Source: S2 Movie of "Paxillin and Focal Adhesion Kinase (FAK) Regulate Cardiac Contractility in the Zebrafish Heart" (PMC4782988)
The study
Paxillin is an adaptor protein found at focal adhesions. The authors inject morpholino antisense oligonucleotides into one-cell zebrafish embryos to knock down Paxillin, and ask what this does to the heart, using live movies, measurements of ventricle diameter and protein analysis.

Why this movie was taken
It shows the heart of one living embryo at 72 hours post fertilization (hpf) that was injected with MO1-paxillin, a morpholino directed against the translational start site of paxillin (5.4 ng in the experiments described). A separate movie (S1) shows a control-injected embryo of the same age. It is a single panel of transmitted light without fluorescent markers; movies were recorded on a Leica DM IL LED microscope. For documentation, the embryo medium contained phenylthiourea to delay pigmentation. Frame interval, playback speed and scale are not given; no clock or scale bar is printed. Many of the 602 frames are repeats (about 237 distinct). The view and orientation are not stated for the movie.

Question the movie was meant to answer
How does the heart of a MO1-paxillin-injected embryo look and beat at 72 hpf, compared with a control-injected embryo?

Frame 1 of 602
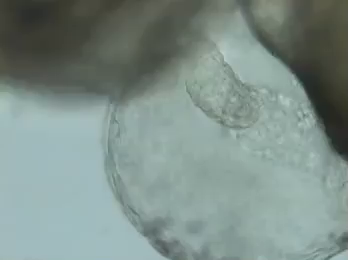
The heart of this 72 hpf embryo hangs in a hugely swollen pericardial sac, a sign that its circulation or fluid balance is failing. Normally at this age, blood enters the atrium from the yolk side, passes the atrioventricular canal into the ventricle, and leaves through the outflow tract toward the head. The two chambers lie looped side by side in a snug pericardium and contract in sequence, two to three times per second.

Here the compact, dark-edged chamber near what is probably the head is most likely the ventricle. The paler, granular tissue extending from it toward the presumed yolk is probably the atrium and inflow region. The chambers lie almost end to end, suggesting incomplete looping or a heart stretched by the edema; one view cannot separate these.

In other work, paxillin links integrins and their partners, such as FAK and vinculin, to actin; in heart muscle, such adhesions help anchor sarcomeres and transmit force and mechanical signals. The morpholino tests whether the heart needs that link to pump. Edema alone is not specific to paxillin loss, and embryos this small can survive on oxygen diffusion despite poor flow. A single frame cannot show whether either chamber contracts, so its phase in the beat is unknown.

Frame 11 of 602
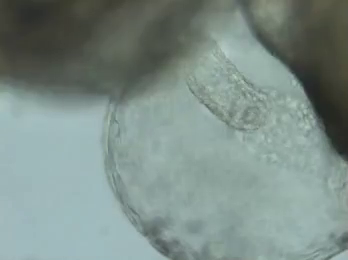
The heart is moving on its own, and the presumed ventricle is finishing one contraction and starting to relax, so its muscle can still contract despite paxillin knockdown. The pericardial wall and body stay nearly still. The fluid-facing wall moves inward, leaving the chamber body about 5-9% narrower at frame 5 than at frame 1, while the yolk-facing wall, indented at first, straightens outward and the atrial end lengthens toward the atrium. Most of this is done by frame 8; by frame 11 the body is back near its starting width.

The two ends are therefore out of step: the body is still shortening as the atrial end lets go. A contraction that reached the atrial end first would do this, but a pull from the atrium or a tilt of the heart could too. The thick, double-contoured ventricular wall fits shortened muscle. The ring sharpening at the atrial end is probably the atrioventricular canal seen nearly end-on.

No blood cells can be followed through the chambers, so motion does not yet show effective pumping. Beat rate remains unknown without a frame interval.

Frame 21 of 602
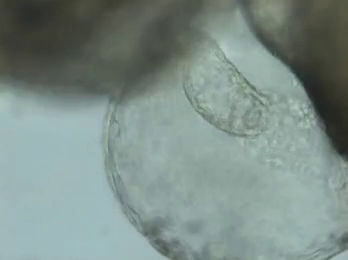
The presumed ventricle is now relaxing and filling. Its wall facing the pericardial fluid bows outward into a smooth curve, while the yolk-facing wall stays nearly in place, so the chamber widens by roughly 15% and a paler lumen opens. Most of the expansion comes between frames 13 and 16, with a smaller addition by frame 21.

The heavy, double-contoured wall at frame 11 was therefore myocardium just past peak contraction. Cardiomyocytes thicken as they shorten; as calcium falls and cross-bridges release, the wall can recoil and be stretched by incoming fluid.

The atrium hardly changes outline, so its contribution to filling is unclear. The presumed atrioventricular ring shifts with the ventricle without visibly opening or closing, and no blood cells reveal flow direction. The paxillin-knockdown ventricle can thus contract and re-expand, but this step of the excursion is modest, and judging its weakness requires the control.

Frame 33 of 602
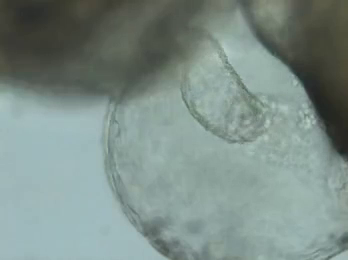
The presumed ventricle first takes on more volume, then appears to begin a new contraction. By frame 27 its atrial end rounds out and its fluid-facing wall bulges slightly further, while the granular atrial tissue changes texture and a bright lump appears at the junction. That pairing fits late filling from an atrial contraction, although atrial tissue moving through focus could look similar.

By frame 33 the yolk-facing wall thickens, darkens and bends inward, while the opposite wall stays bowed out. The chamber therefore curves more than it narrows: probably early shortening on one side before much blood leaves, though a tilt of the whole heart is possible. The return of the indentation seen in frame 1 suggests a repeating beat, so paxillin-knockdown myocardium can still be excited again after relaxing. Repeated frames account for the apparent pauses and prevent timing.

The supposed atrioventricular ring blurs into the rounded end rather than clearly closing, so valve action remains unproven.

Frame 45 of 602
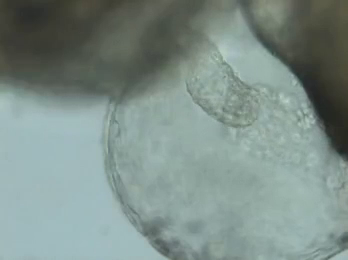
The presumed ventricle now completes the contraction that began on its yolk-facing side, its clearest so far. Its fluid-facing wall stays bowed out through about frame 37, although the chamber is already slightly narrower than at its fullest, near 29. The body then shrinks mainly between frames 39 and 43, with little added by 45. The fluid-facing wall moves inward, the rounded atrial end retracts toward the head, and the pale lumen becomes smaller and more textured; the short axis has lost nearly a quarter of its full width. Shortening along with narrowing fits cardiomyocytes contracting around the chamber, so paxillin-knockdown muscle can still generate coordinated force.

As the ventricle shrinks, the granular atrial tissue becomes more prominent beside it and its upper margin bulges. The atrium is probably relaxing and being stretched as the junction is pulled headward, although backflow or a focus shift could contribute. The lumen does not clearly empty, and no blood cells reveal where fluid goes.

The wall looks heavy both just after a contraction and at the start of this one, so its darkness alone does not tell the phase of the beat.

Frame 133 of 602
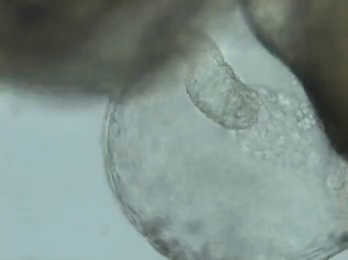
The paxillin-knockdown heart keeps repeating much the same beat, so excitation and relaxation are sustained: the ventricle is again small at frame 133, nearly matching frame 45, and the pericardial edema is unchanged.

Filling comes in two steps. After its smallest state near frame 95, the ventricle lengthens and widens somewhat by frame 105 and changes little to 111. It then widens by a further sixth by 117, just as the upper margin of the atrial tissue drops and leaves a taut fold at the junction. That order suggests early recoil and filling, then an atrial contraction adding volume. The ventricle stays full to 122, shrinks quickly by 127 and a little more by 133, as the atrial margin rises again. Atrioventricular conduction therefore probably still works, although the ventricle may partly be tugging the atrium.

The lumen still does not visibly empty, and forward flow remains unproven; any loss of contractile strength needs the control.

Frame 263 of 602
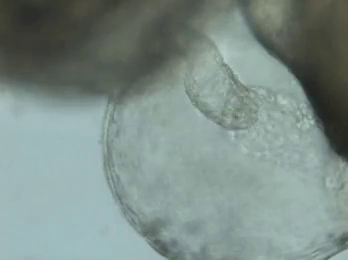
The paxillin-knockdown heart holds a steady rhythm: the ventricle returns to nearly the frame 133 shape, and its fullest states near frames 29, 117 and 251 fit a repeat of about 44 frames. The pacemaker and conduction therefore keep working over this interval, with no visible fatigue or dropped beat and no change in the edema.

Contraction seems to travel along the ventricle. From its fullest state near 251, the atrial end draws in and becomes dense by 257 while the headward fluid-facing wall stays bowed; by 263 the body too has narrowed by about a fifth, and in the matching later phase, 219 to 230, it narrows further. Excitation may be spreading from the atrioventricular junction toward the outflow, although tilting could mimic this. Frame 263, like 45 and 133, is therefore late in contraction but not at its end.

Even at 230 a pale lumen remains, so ejection looks incomplete. The dense cluster at the atrial end may be atrioventricular cushion tissue pressed together, but valve closure and forward flow remain unproven.

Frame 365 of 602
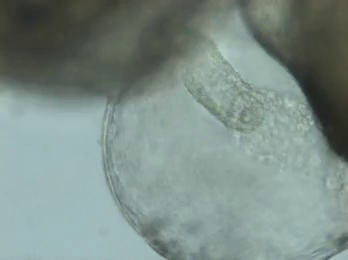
The paxillin-knockdown heart shows no progressive change: about two beats later, the ventricle still goes through the same filling and contraction in about 44 frames, and the pericardial edema is unchanged. Pacemaking and conduction therefore remain stable, and so, by inference, does the calcium cycling behind each beat.

This cycle supports the two-step filling and the contraction wave. The ventricle widens between 327 and 332, pauses, then reaches its fullest state at 341 as the atrial margin folds at the junction. Its atrial end tightens by 349 while the headward part stays bowed; by 359 the whole chamber has narrowed, to about 70% of its full width, and at 365 it is still narrow, just starting to relax. The fluid-facing wall now looks thick, as expected of shortened cardiomyocytes.

The presumed atrioventricular ring is distinct during early filling, crowds into a dense cluster at 343-349, then reappears. Cushion tissue squeezed as contraction begins could explain this, but so could tilting. Without traceable blood cells, neither valve closure nor net forward flow is shown.

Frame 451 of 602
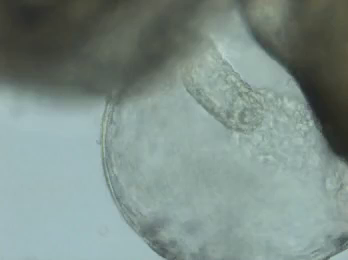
The paxillin-knockdown heart is still cycling stably: at about 44 frames per beat, it returns at frame 451 to almost the same narrow ventricle as at 365 and 407, with no visible change in the edema over these two beats.

This beat strengthens the contraction-wave reading. The ventricle fills between 413 and 429 and stays full to 435. By 437-439 its atrial end has tightened while the fluid-facing wall is still bowed; at 441-445 the headward part is narrower but still bulges around a rounded, pale lumen. At 451 the headward part has narrowed further, while the atrial end has lengthened slightly and its ring has reappeared. The region that shortened first thus seems to relax first, as expected if excitation spreads from the atrioventricular junction through electrically coupled cardiomyocytes. Tilting remains possible.

The lumen still does not visibly empty. Sustained rhythm with incomplete ejection would fit weak force transmission, but pericardial loading could contribute too, and the control is needed.

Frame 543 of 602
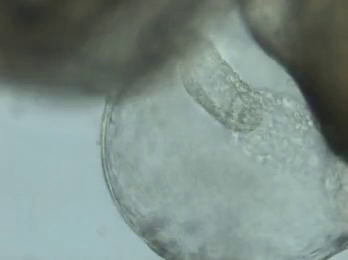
The paxillin-knockdown ventricle is still beating with the same shape sequence and a repeat of about 44 frames. Rhythm and muscle function hold over roughly two more beats, and the edema neither grows nor eases.

This beat shows the wall itself changing. At 499-505 the small ventricle has a beaded yolk-facing wall, which smooths as the chamber fills and is drawn into a straight, taut line by 521, as the atrial margin folds at the junction. By 543 the beading is back. Cardiomyocytes and endocardium probably bunch up when the muscle shortens and flatten when stretched, which would fit elastic recoil of the wall.

Contraction again starts at the atrial end. A curved band around the presumed canal at 515-521 becomes the border of a dense zone by 532-537, which spans the chamber while the headward lumen stays open. That breadth suggests contracting canal myocardium as well as the cushion tissue I proposed earlier. It could hinder backflow, but without visible blood cells this remains a guess.

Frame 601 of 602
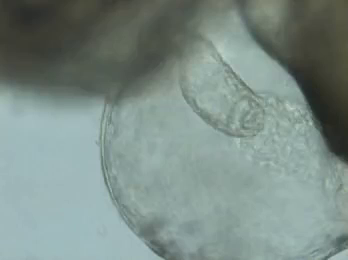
The paxillin-knockdown ventricle ends the movie partway through filling, at the same stage it reached at frame 557. The repeat is still about 44 frames, so rhythm and edema are unchanged.

This beat refines the wall reading. As contraction begins (568-579), the yolk-facing wall is thick and smooth, and a dense wedge pinches the atrioventricular junction while the headward lumen stays open. Beading is clear only once the body has narrowed at 585, persists while the chamber begins to refill through 599, and is fainter by 601. It therefore probably marks the fully shortened wall and its slack early recoil, not shortening in general.

Overall, pacemaking, conduction and an ordered contraction sequence survive, so this knockdown does not abolish the heartbeat. The ventricle's short axis still shrinks by roughly 28% in each beat, with no decline over the movie. Yet a pale lumen remains, the sac stays swollen and no passing blood cells can be identified, so pumping may be weak. Whether lost integrin-actin coupling, altered heart shape or edema limits it cannot be told from this embryo alone; that needs controls and measurements in many embryos.

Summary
At 72 hpf this paxillin-knockdown heart beats rhythmically inside a hugely swollen pericardial sac. Its compact chamber, probably the ventricle, fills in two steps: early recoil, then further widening as the atrial margin drops and folds at the junction (frames 105-117, 327-341), probably an atrial contraction; this pairing recurs with each beat. It is fullest near frames 29, 117, 251, 341 and 431. The atrial end then tightens while the headward fluid-facing wall stays bowed (257, 437-439), and the body narrows afterward (359, 451, 585). The yolk-facing wall indents near the junction before it does so headward, and the atrial end re-lengthens first. This fits excitation spreading from the atrioventricular junction toward the outflow, although both ends begin narrowing almost together and tilting could mimic a wave.

The cycle repeats about every 44 frames, 13-14 beats in all, with no dropped beat and no decline in wall excursion. Sac wall and body drift slowly together, so the embryo probably moved; edema growth is not demonstrated. Pacemaking and contraction persist, but effective pumping is not shown.

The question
The movie answers partly. The control embryo (S1) has a snug pericardium and a compact heart, whereas this embryo has severe edema and a ventricle and atrium nearly end to end, suggesting poor looping or stretch (frame 1). In the control, dark blood cells fill the ventricle as it expands and become hard to see as it contracts, and a ring, probably the atrioventricular opening, narrows from round to a slit. Here no such cells appear and the ring only crowds and reappears, so flow and valve closure are not shown, though the coarser picture could hide cells.

MO1-paxillin does not abolish rhythm or contractility here. The ventricular short axis narrows by roughly 28% per beat, against roughly a third in the control. That is at most a modest deficit, read from one embryo each in a single plane. Heart rates cannot be compared because frame intervals are unknown. The fak1a+fak1b knockdown embryo (S3) also has a huge sac and a stretched heart, so this shape is not unique to paxillin loss. One embryo cannot separate paxillin loss from edema or morpholino side effects.

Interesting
1. A dense zone spans the atrioventricular junction as contraction begins (532-537, 568-579). Canal myocardium may squeeze early and limit backflow, which in other work is prominent before valves form (PMC2773122). Confidence is low to moderate, since tilting could contribute. Fast light-sheet imaging of labelled myocardium and endocardium, with calcium mapping, would test it.

2. The yolk-facing ventricular wall is beaded when shortened and early in recoil (585-599), then smooth when stretched. The beading is fairly clear; its cause is not. Cells may simply bunch up, or wall layers may be poorly attached. Membrane and sarcomere reporters, compared with controls and paxillin-mRNA rescue, could distinguish these.

3. The dark edge beside the atrial tissue, probably yolk, pulses with each beat, moving slightly toward the atrium (only 1-2% of the ventricle's width) as the ventricle reaches its smallest (about 361, 407, 451). A similar pulse at the beat period occurs in the control, so it need not reflect the knockdown or the stretched heart. Tugging on the inflow attachment or changing inflow pressure could cause it. Tracking labelled red cells at the inflow, then stopping contraction reversibly, would help.

